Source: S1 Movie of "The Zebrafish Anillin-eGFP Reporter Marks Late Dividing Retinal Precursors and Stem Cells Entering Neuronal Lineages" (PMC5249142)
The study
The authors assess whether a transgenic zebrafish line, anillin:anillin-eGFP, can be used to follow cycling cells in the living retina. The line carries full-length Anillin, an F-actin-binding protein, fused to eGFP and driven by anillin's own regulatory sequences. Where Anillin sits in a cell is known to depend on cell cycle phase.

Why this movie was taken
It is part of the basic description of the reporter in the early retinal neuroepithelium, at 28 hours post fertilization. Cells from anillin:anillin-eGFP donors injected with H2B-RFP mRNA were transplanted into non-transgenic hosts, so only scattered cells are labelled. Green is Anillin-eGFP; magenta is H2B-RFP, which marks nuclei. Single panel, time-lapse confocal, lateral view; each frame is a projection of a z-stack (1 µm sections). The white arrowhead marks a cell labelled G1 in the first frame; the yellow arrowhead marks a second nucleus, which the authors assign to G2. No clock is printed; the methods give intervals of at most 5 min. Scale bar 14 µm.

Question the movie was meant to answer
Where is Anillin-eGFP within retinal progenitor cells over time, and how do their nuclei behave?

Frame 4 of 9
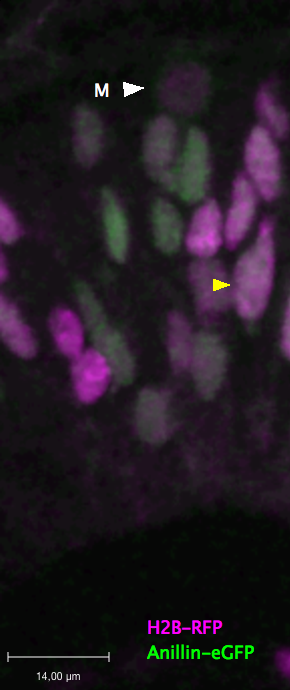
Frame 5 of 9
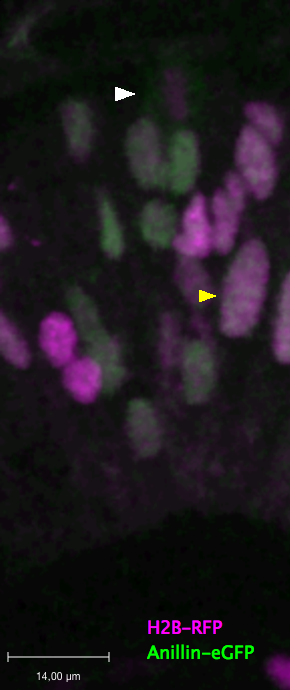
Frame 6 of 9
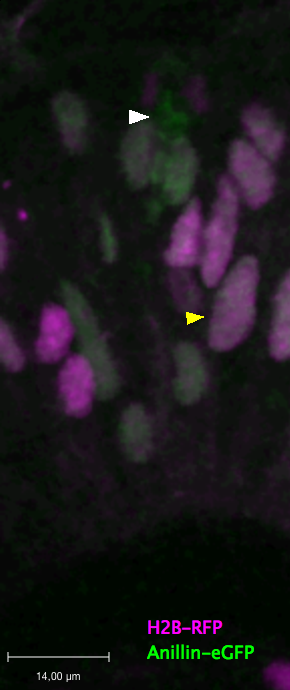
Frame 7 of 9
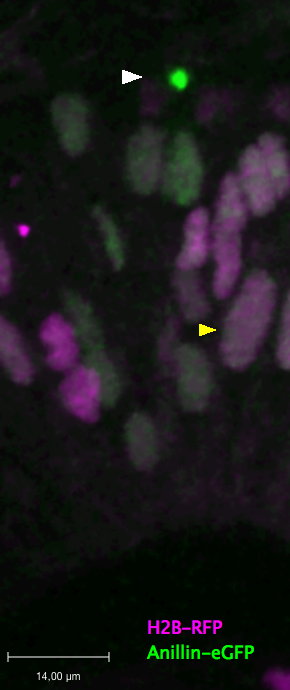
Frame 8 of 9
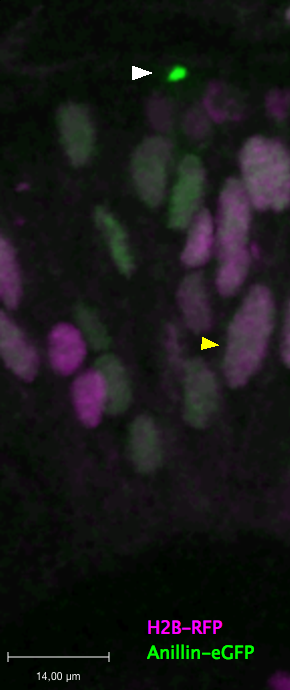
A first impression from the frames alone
Brief trail of Anillin patches along the probable basal process during late anaphase or telophase. Seen: in frame 6 only, Anillin-eGFP is concentrated below the separating chromosomes and faint patches continue deeper, some beyond the nuclei beneath; one frame later the patches are gone and a bright apical spot is present. Known: Anillin clusters have been described in basal processes of dividing neuroepithelial cells, linked to process splitting and moving to the cell body before anaphase onset. Inference: the patches may be Anillin travelling up a retained or splitting basal process, here apparently later than in that description. Nuclear Anillin of an overlapping cell is an alternative, particularly since the round Anillin-positive nucleus in that area vanishes in the same frame.

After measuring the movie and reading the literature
Anillin patches below a dividing eye progenitor
In one frame of the only dividing zebrafish retinal cell in the movie, the division protein Anillin appears not only at the basal furrow but also in one clear and one very faint patch deeper down; whether these lie in that cell's thin basal process cannot be tested here.

What would decide this - unprojected sections, a membrane marker, faster imaging - is not available, and only one cell divides in the movie. The basal-process reading therefore stays untested.

A retinal progenitor divides at the apical surface. In frame 6, with its chromosome sets apart, Anillin-eGFP gathers between and below them; one frame later it is a bright apical spot. The strong part is ordinary. The basal cluster (G 56, R 10) is what the authors describe as the start of cytokinesis, closing from basal to apical, and mark in Fig 1C at 25 min.

The deeper signal is mixed. Green between the two underlying nuclei has the colour ratio of nuclei and was similar a frame earlier, so a continuous trail is not shown. Below them, patch A is real. Its histone signal at matched green is 22, against 32-43 in the other frame-6 nuclear boxes. That alone is not decisive: of five histone-poor green blobs in nine frames, four others, three of them beside or at the ends of nuclei late in the movie, are as poor. A differs by reaching 3.6 µm from any histone, against 1.1-1.8 µm. It is visible, unmarked, in Fig 1C. About 21 µm below the cluster, patch B is faint (31 over 17.2 ± 2.2), and lies on the line through the cluster and A; but the one other blob like it in that frame lies off the line.

I put A lying in the mother's basal process at about 40%. The main rival is that a neighbouring nucleus, which vanishes just there at the same step, moved apically with cortical Anillin behind it: in this retina actin accumulates basal to nuclei and active myosin lies just basal to apically moving ones. A leaving nucleus or a change in the projected range is also open. The same paper reports F-actin absent from the basal process during mitosis and cytokinesis, which counts against an F-actin-binding protein there. In S2, 2 of 6 furrow rings had a basal peak above all their parallel control lines, with about 1.2 expected by chance, so there is no repeat; dense labelling makes this a weak negative. Travel along the process, or splitting, cannot be measured from one frame.

Anillin clusters in dividing basal processes are, from memory, described by Kosodo et al. 2008, which I could not open. If confirmed, only late timing and zebrafish retina would be new. This is a modest lead.

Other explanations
Rival 1: Anillin behind a nucleus of another cell moving apically, e.g. the round nucleus of frame 5 moving up behind the pair. For: it vanishes in the frame in which A appears; in this tissue actin often accumulates basal to nuclei and active myosin dots lie just basal to apically moving nuclei. Against: no third nucleus can be resolved with certainty in frame 6; does not explain B. Untested. About 30%.
Rival 2: edge of an overlapping or leaving nucleus, or a z-range change in the projection. For: nucleus lost, large field shift 6 to 7, A retains some red (R 22-25 against 14-17), and 4 other blobs at the edges of labelled areas are equally histone-poor. Against: A reaches 26 px from histone, the others 8-13; the lost nucleus had G/R 1.22, A 2.4. About 20%.
Rival 3: noise or compression. A: G 43 over 17.2 ± 2.2 and visible in Fig 1C, though that is the same data; about 5%. B: about 40%, because of its peer.
Rival 4: A as tapering basal cytoplasm of the mother, with Anillin merely released at nuclear breakdown rather than clustered. Compatible with (b) and not separable from it; it would remove the novelty.

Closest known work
Nearest opened: PMC2791877 (Norden et al. 2009), same tissue: F-actin 'distinctly absent' from the basal process during mitosis and cytokinesis and back once cytokinesis is complete; active myosin dots basal to apically moving nuclei. Differs: actin and myosin reporters, not Anillin. 
PMC5249142 (source, opened): same movie; basal cluster and apical midbody, not the deeper patches.
PMC5290330 (opened): human progenitors; basal fibre thins to varicosities in mitosis in radial glia, retracts in neuroepithelial cells; cites the splitting model; no anillin passage found.
PMC2599871 (Kosodo et al. 2008; tried, NOT openable; title confirmed from a reference list). From memory and the first reader's note: anillin clusters in basal processes reach the cell body before anaphase. 
Paolini et al. 2015 on this reporter: not found. 
Left as new, only if the patches are in the process: presence after chromosome separation, in zebrafish retina, in one cell.

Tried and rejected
Counting the green between the nuclei as trail: rejected. First null test for B masked bright green and excluded B and its peers; redone with a histone mask, which brought up the peer at (275,397). Low histone as proof that A is not nuclear: weakened, 4 other blobs share it; distance from histone kept. Channel misregistration as cause of A: rejected, 0.1 px. S2 as replicate: 2 of 6 against 1.2 expected. Movement of patches: not measurable from one frame.

